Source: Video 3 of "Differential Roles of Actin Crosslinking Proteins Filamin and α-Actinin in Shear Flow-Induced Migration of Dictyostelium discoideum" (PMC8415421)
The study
The authors use Dictyostelium amoebae with or without the actin crosslinkers filamin (ddFLN) or α-actinin, and examine how the cells respond to shear flow, to a chemoattractant, and when left unstimulated.

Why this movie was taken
It is the unstimulated comparison, with no flow and no added chemoattractant. Vegetative, bacterially grown single cells lie on the floor of a fluidic chamber. Two panels side by side: left, labelled "vector", filamin-null (fln–) cells carrying empty vector; right, labelled "ddFLN", fln– cells given back mCherry-tagged filamin. Both lines also express RBD-GFP, a sensor of active Ras, but imaging is brightfield at 200X, so no fluorescence is shown and grey levels report no marker. Frames are 10 s apart; the printed clock (min:s) runs from 00:00 to 05:00. No scale bar is visible in the frames supplied. The matching of file to caption rests on the file number, labels and duration; Video S5 (wild-type background) has a similar design.

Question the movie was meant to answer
How do unstimulated cells with and without filamin move, and do the two lines differ in speed or in the straightness of their paths?

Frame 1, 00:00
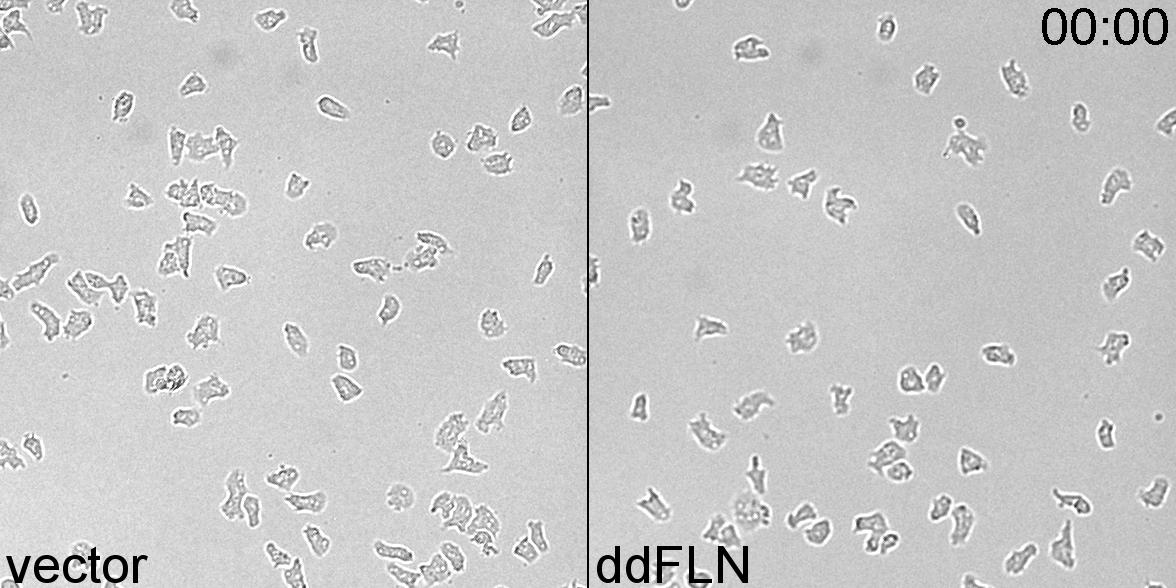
These are vegetative Dictyostelium amoebae, solitary hunters that crawl by pushing out pseudopods filled with freshly polymerised actin while myosin II contracts the rear and sides. From other work, Ras activity arises in spontaneous patches that promote actin assembly, so a cell can extend protrusions and wander without any external cue. Filamin dimers join actin filaments into an elastic network, which should help the cortex turn polymerisation and contraction into shape and traction. The experiment asks whether removing filamin (vector) or restoring it (ddFLN) changes the speed or straightness of this self-driven movement.

Both populations are already attached and probably motile: most cells are irregular, with several blunt or pointed projections, while others are elongated. Their long axes share no obvious direction, as expected without flow or attractant. Filamin-null cells evidently still spread and build protrusions, so other actin-binding proteins must support basic shape. Small round inclusions inside some cells are probably vacuoles or endosomes. The null cells are more crowded and often touch, which could deflect their paths independently of genotype. One narrow-waisted profile among them may be a dividing cell or two cells in contact. A single frame cannot reveal fronts, speed or persistence.

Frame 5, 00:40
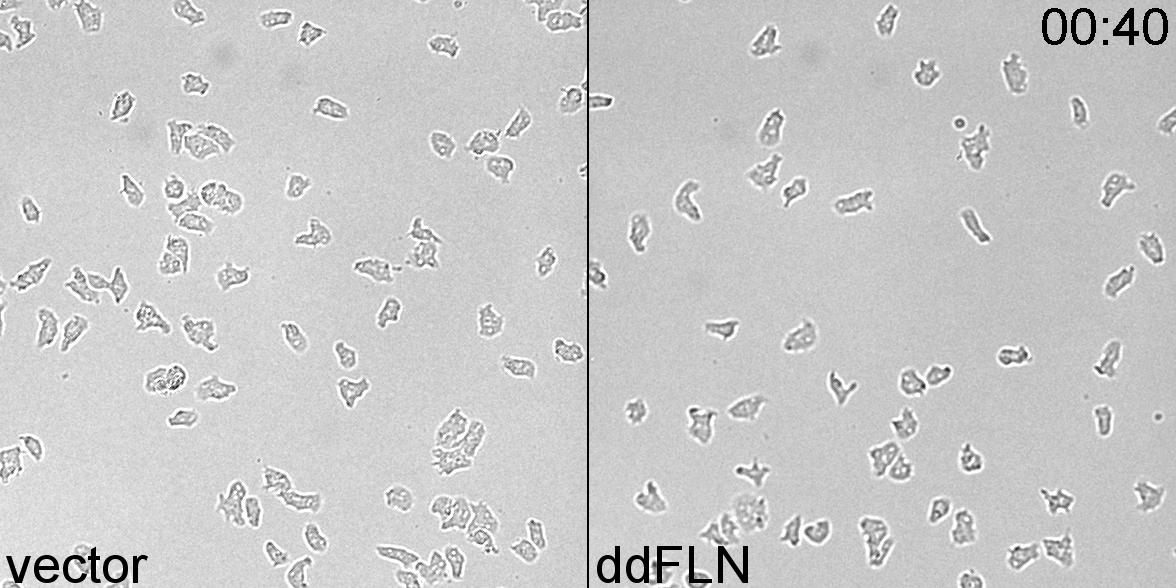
Both lines are remodelling their actin cortex faster than they travel: in 40 s cells repeatedly extend and withdraw pseudopods, yet the trackable cells all move less than a body length and show no shared drift. This fits spontaneous, internally driven protrusion, with net movement requiring one front to outlast its rivals. Among filamin-rescued cells, one that began with a deep notch between protrusions draws itself into a single elongated body and advances. A many-pointed neighbour becomes a teardrop with a broad, smooth edge, while another cell splits its end into a V, as if two pseudopods were competing. Probably, actin assembly continues at the winning site while the others retract under myosin II tension.

Filamin-null cells also change outline and shift, and three of them gather into a tighter cluster, so filamin is not required for protrusion or crawling. The null cells gain less ground, however: those that can be followed separately shift by a median of less than a tenth of a body length, against about a fifth for rescued cells. Filamin may help turn protrusion into displacement, but one field over 40 s cannot show that genotype is the cause. Straightness is undecided.

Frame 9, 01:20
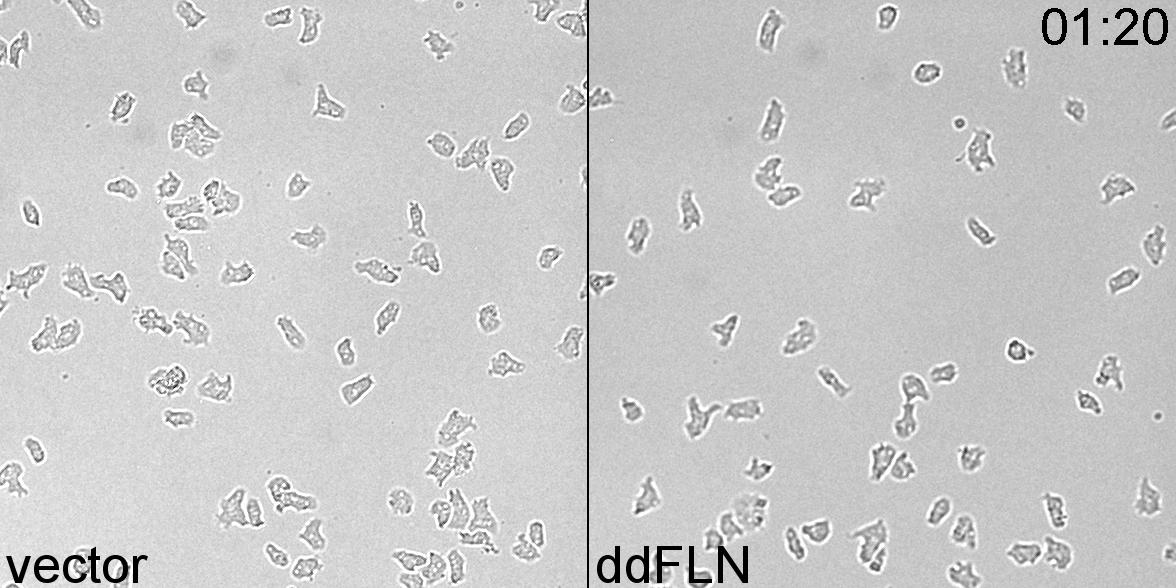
Pseudopod competition is now visibly resolving: the V-shaped filamin-rescued cell loses its fork and becomes a single rod within about 30 s, which supports the earlier idea that one protrusion wins while the other is pulled in. The process also runs the other way, as an elongated rescued cell breaks into several points, so polarity is easily lost. Without an external gradient, local Ras and actin activity is probably rising and fading at shifting sites, with cortical tension suppressing the losers.

Filamin-null cells make similar switches: one builds a tall new lobe from an oval body, another resolves from a triangle into a rod, and a third swings its long axis sharply. A narrow-waisted null cell thickens its waist rather than severing, which argues against division there. Contacts form and break in both lines: one null pair separates while another meets, and a rescued cell extends a stalk-like pseudopod until it touches a neighbour that had been clearly separate. Some adhesion is therefore reversible, though not necessarily all. Most cells still travel less than about a body length, and over this interval the two lines cover similar ground.

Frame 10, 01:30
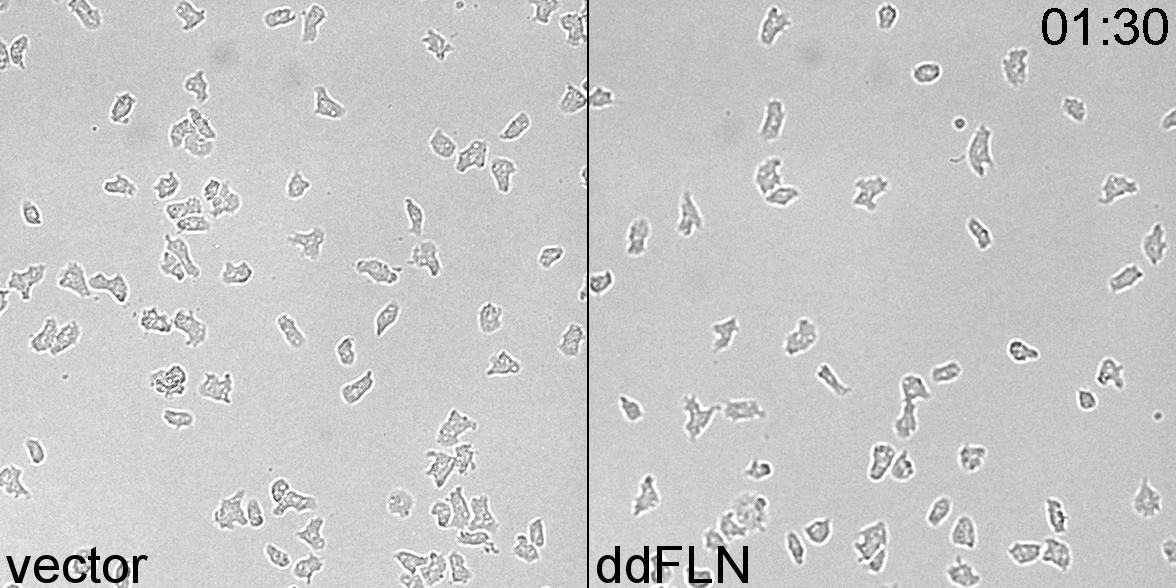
Individual pseudopods are remodelled within 10 s, while the cell bodies barely move, so shape is again changing faster than position. One isolated filamin-null cell, previously oblong, pushes a new lobe sideways and becomes three-pointed. Another loses its smooth bean outline and sprouts points at one end. Fresh actin assembly probably drives these protrusions, and filamin is evidently not needed to start them on this timescale.

Among rescued cells, a ragged, many-pointed one draws in most of its projections and becomes a smoother spindle. It keeps a thin thread at its side that has been there since 00:00, when it was shorter and tipped by a knob. More of the thread now projects, and it curves freely. A retraction fibre, a long-lived filopodium or a foreign filament partly held by the cell could each look like this. A compact rescued cell lengthens while another shortens and rounds, so extension and contraction are not synchronised between cells. A large, flat rescued cell stays in place while ruffling along one margin, where one ruffle forms a ring, possibly a fluid-uptake cup.

Several null pairs and clusters stay in contact, making their adhesion brief only in some cases. Neither speed nor straightness can be judged from this interval.

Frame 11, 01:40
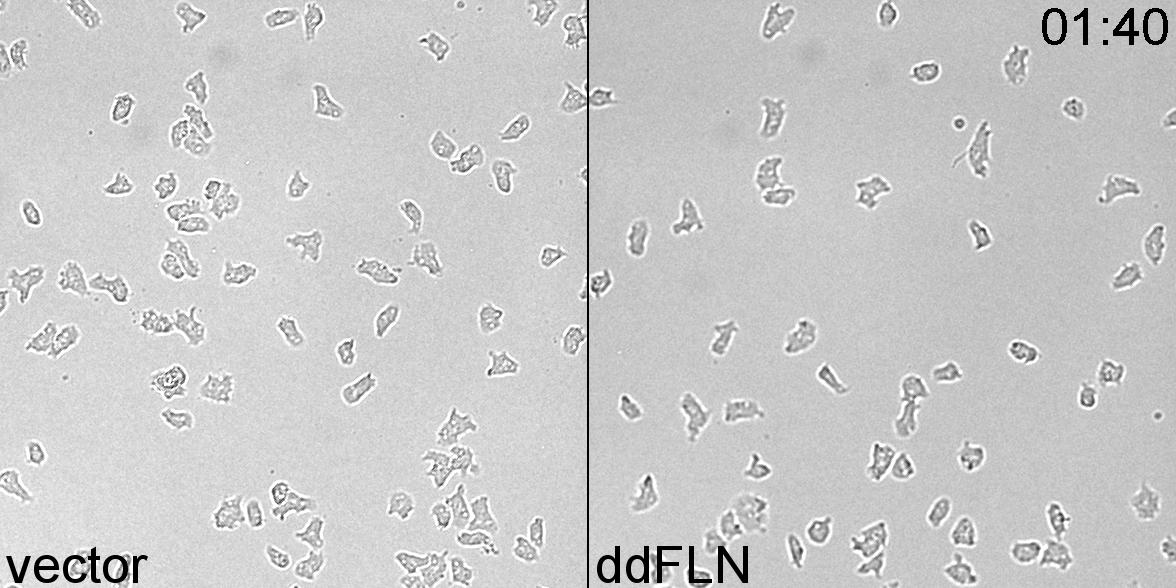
Cells of both lines keep exchanging one set of protrusions for another with little net displacement, as expected if actin assembly flares and fades at several sites instead of settling on one front. A broad filamin-null cell pulls in its long corner projections and is left with a scalloped edge of short points. Its neighbour sends up a narrow extension, and a nearby bean-shaped cell sharpens at one end. A rounded, smooth-edged null cell becomes angular. Retraction therefore still works without filamin, probably through myosin II contraction and actin disassembly.

Among rescued cells, one withdraws the arm touching its neighbour and separates within 10 s, another fans from a spindle into a broad-based triangle, and a compact one becomes three-pointed. The thread beside the spindle now looks straighter; tension on a retraction fibre could do this, but a flexible filopodium remains possible. Neither line shows a clear advantage in speed or straightness.

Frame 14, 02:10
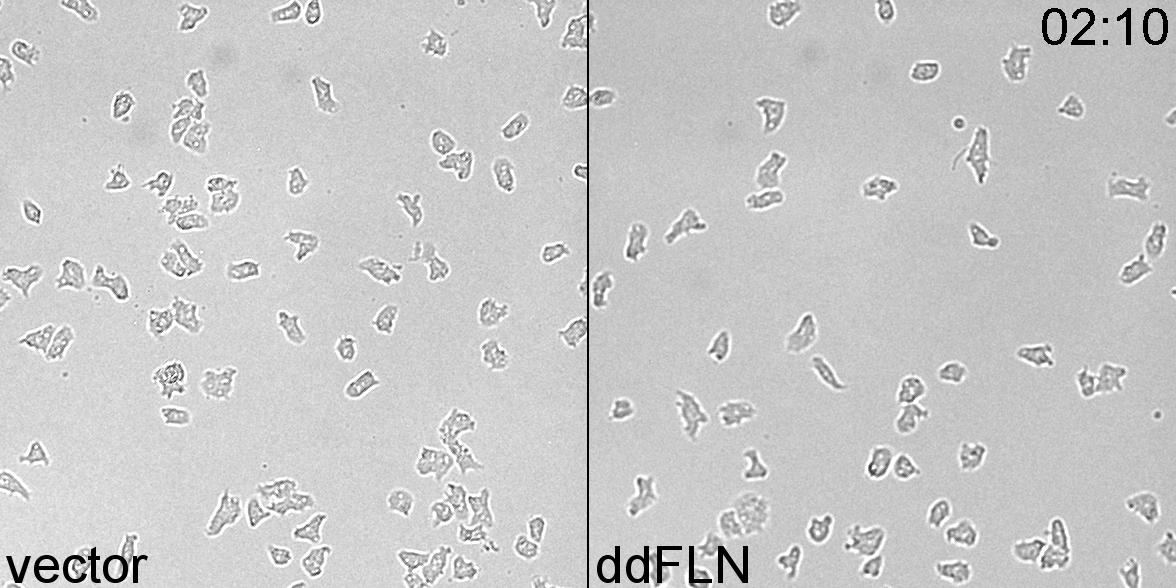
Polarity is consolidating in some cells and dissolving in others, while most bodies stay within about one length of where they were. A star-shaped filamin-rescued cell pulls in its arms within 20 s and becomes a short oblong, whereas a triangular one stretches into a diagonal body with a forked end. Myosin II tension, coupled across the cortex, probably helps a cell suppress surplus fronts.

Filamin-null cells do this too: one irregular cell smooths into a rounded rectangle, and a broad ragged one narrows and lengthens. Another draws most of its visible body to one side of a thin, pale lobe, which could be a flattened pseudopod or a trailing edge that detaches poorly. A scalloped null cell barely moves.

In a null cluster, one cell pulls away as two others become linked by a narrow neck; a rescued pair also meets. The thread on the rescued cell has persisted but curves again, weakening the tension reading. A genotype difference still needs longer tracks.

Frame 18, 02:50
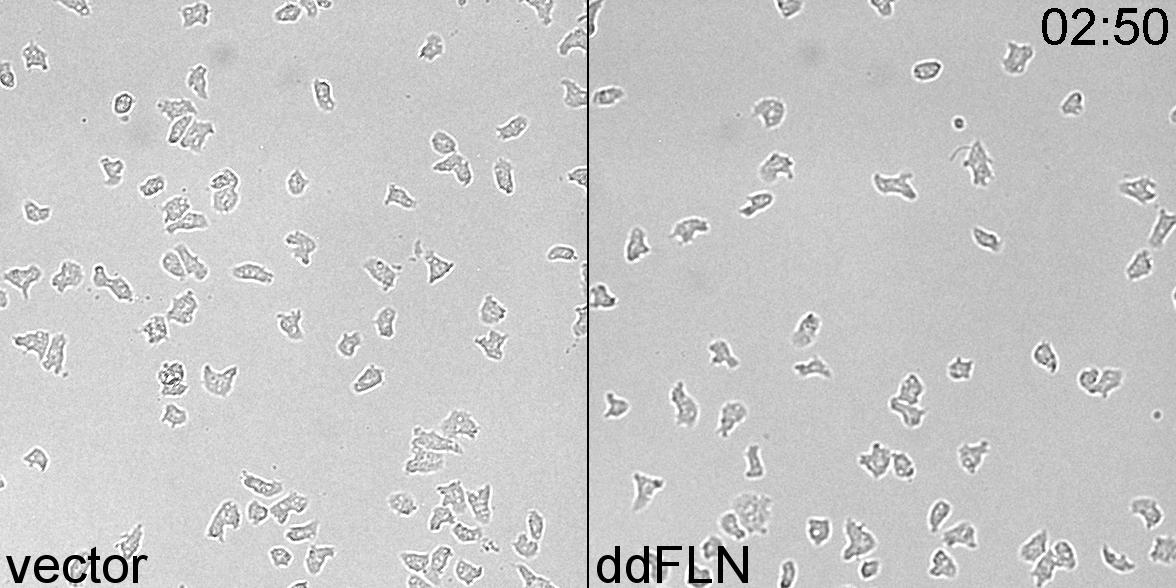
The cells are still swapping fronts, but polarity is now settling in a few. The scalloped filamin-null cell, which had barely moved, pulls in its small points over about 30 s and forms one smooth, convex margin opposite two horns. Myosin II tension probably clears the surplus fronts, though without displacement the smooth side could be a broad front or a contracted rear. Other null cells lengthen from an oblong into a rod or round from a star into an oval, so symmetry breaking and retraction both proceed without filamin.

The null cell with the pale lobe reels most of that lobe into its body and becomes a triangle, but a narrow strip that lay beside the lobe stays fixed on the floor. Being drawn in behind the body, the lobe was probably a tail, not a pseudopod, and the strip is probably the part that failed to detach. Stationary structures shed along retraction fibres have been reported in randomly migrating Dictyostelium (PMC12887596).

Among rescued cells, a short oblong stretches into a rod with split ends, a slender one shortens, and a touching pair separates. The spindle's thread persists as its cell becomes bushier. Most displacements remain below a body length in both lines.

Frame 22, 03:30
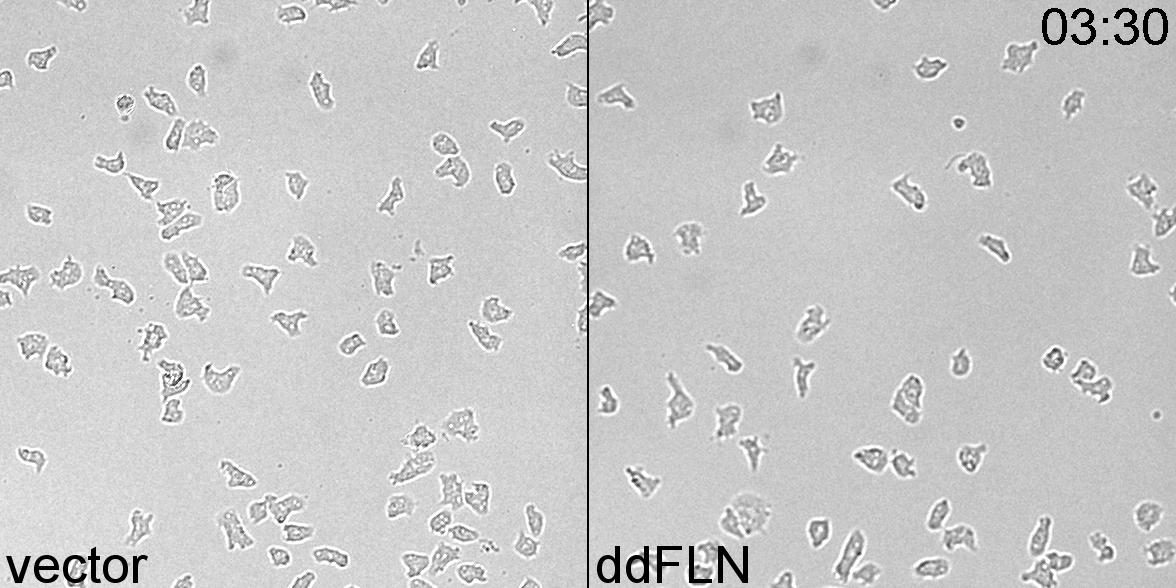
Clear protrusion asymmetry does not guarantee progress. The two-horned filamin-null cell keeps its horns and broad convex side for 40 s yet stays put, so I would withdraw my suggestion that this shape marked settled polarity. Perhaps the two horns pull against each other, with neither gaining enough traction.

Another null cell goes from rod to fork as new points emerge at one end, reversing the fork-to-rod change seen earlier. Rescued cells go both ways: a split-ended one resolves into a smooth diagonal rod, while a simple rod grows side points. Front loss and renewal therefore occur with or without filamin.

The pale remnant stays fixed after its null cell has left, consistent with membrane or cytoplasm left stuck to the floor. One null cell leaves its cluster, whereas paired outlines in both lines merge, probably through close contact or overlap; fusion cannot be inferred. Most displacements remain around a body length or less, without an obvious genotype difference.

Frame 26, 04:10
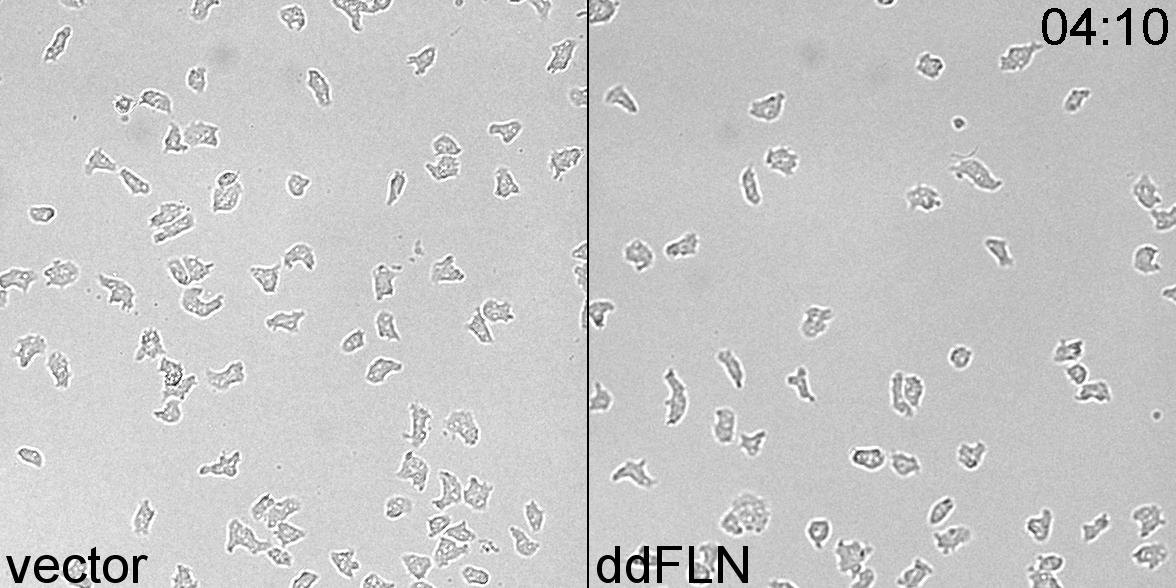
The two-horned filamin-null cell breaks its stalemate: one horn is absorbed while the other broadens and draws the body into an oblong. This strengthens the idea of competing fronts, with actin assembly probably persisting at the winner, though the cell gains little ground. Two other null cells go the opposite way, bending into crescents around deep notches. These could be cells with paired pseudopods or large cups for fluid uptake; brightfield cannot tell.

A ragged null cell stretches into a rod, briefly touches its compacting neighbour and then parts from it, so contact need not become lasting adhesion.

Among rescued cells, a bushy one elongates and its thread comes away: over 40 s the thread slides along the cell's margin until both of its ends lie outside the body. A filopodium or anchored retraction fibre should stay rooted in the cell, so this was more likely a foreign filament that the cell had partly held, or a fibre already cut loose. A T-shaped cell smooths into a rod, but other rods become many-pointed, so restored filamin does not lock in polarity. Two rescued cells that met about three minutes earlier slide from end-to-end contact until they lie side by side. They were separate at the start, so this is persistent contact and not a division. Displacements remain mostly within a body length in both lines.

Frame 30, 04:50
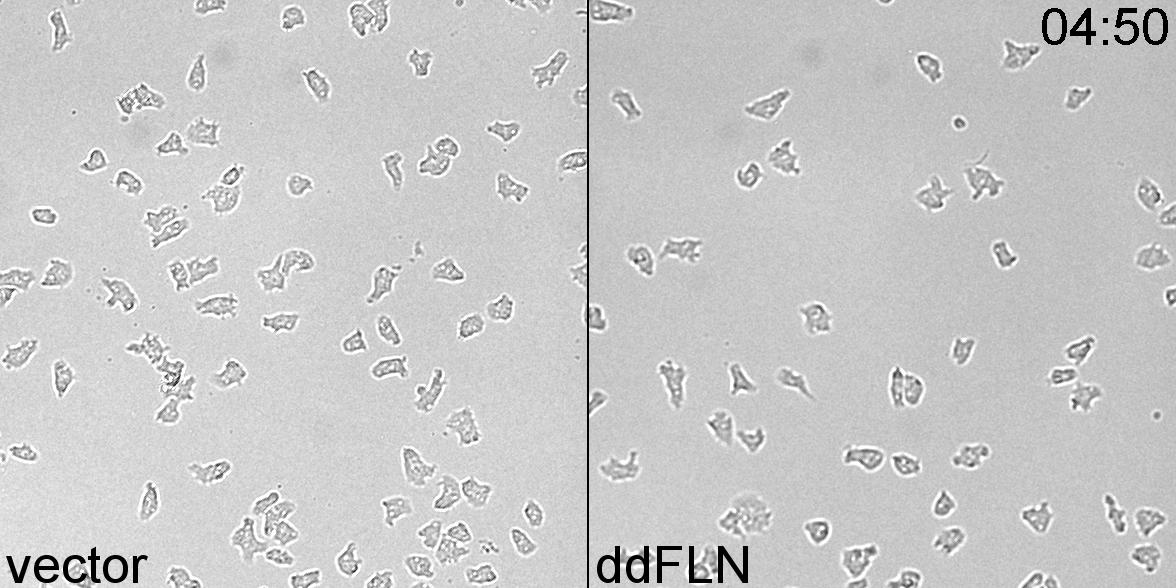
Cells can make headway without keeping one stable front. A filamin-null rod forks, becomes many-pointed and then resolves into a slimmer rod, yet its body advances steadily for about a body length over 40 s. New pseudopods probably arise close enough to the old front for the direction to survive, as in the pseudopod splitting known to make Dictyostelium paths persistent (PMC2920832), which softens my earlier emphasis on front competition stalling movement.

The two null crescents part ways. One fills its notch within about 20 s and becomes an oblong; no large new vacuole is evident, so merging lobes are at least as likely as fluid uptake. The other stays notched and touches a neighbour.

Among rescued cells, one rod compacts into a C shape, another widens into a triangle, and a third forms a slender tail. The cell that had carried the thread shortens into a star, while the thread stays curved beside it as a separate filament almost a body length long. The adjoining rescued pair stays pressed side by side. Most cells remain local, with no clear genotype difference over this interval.

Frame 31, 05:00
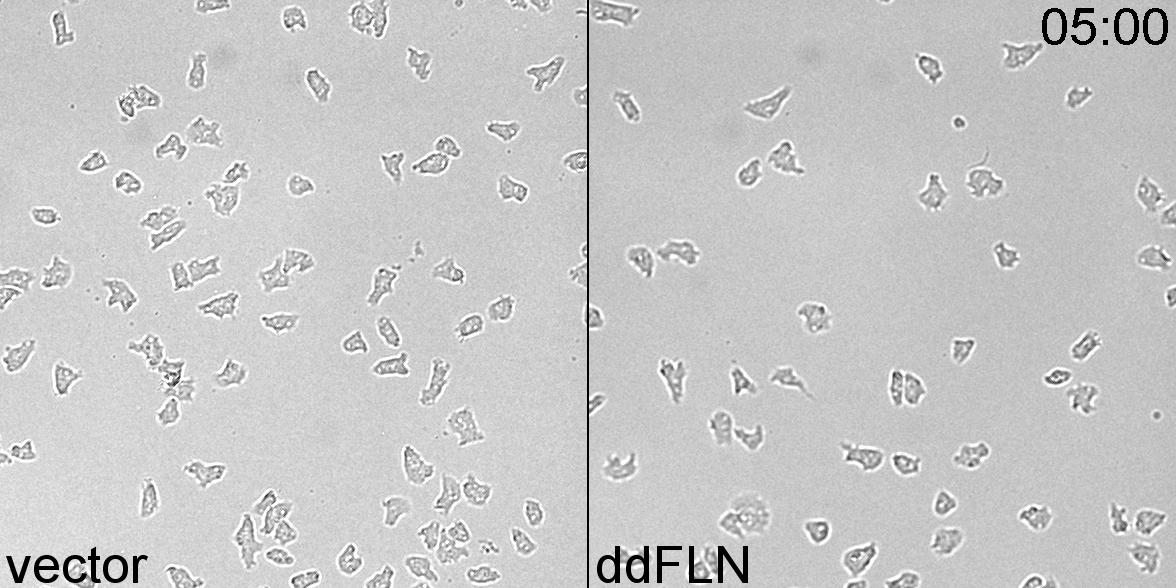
The movie ends with both lines still trading protrusions within 10 s while their bodies hardly move, so most cells have not settled into sustained polarity. A filamin-null rod takes in a side knob and lengthens, and a ragged null cell at the edge of a cluster draws into a spindle; surplus fronts can thus be cleared without filamin, probably by actin disassembly and myosin II tension. Another null cell tapers at one end and widens at the other into a wedge. The remaining crescent keeps both its notch and its contact.

Among rescued cells, the C-shaped one fills in to an oval, which again fits merging lobes or closure of a fluid-filled cup. A short rod breaks into points as a nearby compact cell elongates. The adjoining pair remains pressed together, more than three and a half minutes after the two cells met, so contact can outlast many rounds of pseudopod turnover.

Filamin is not needed to protrude or to wander, but it may affect how far the cells get. Among cells that could be followed for all five minutes, rescued ones end a median of 1.2 body lengths from their start and filamin-null ones 0.7. The lead built up mainly in the first three minutes, and straightness is similar. This is one field per line, and the null cells are more crowded, so the difference is suggestive only.

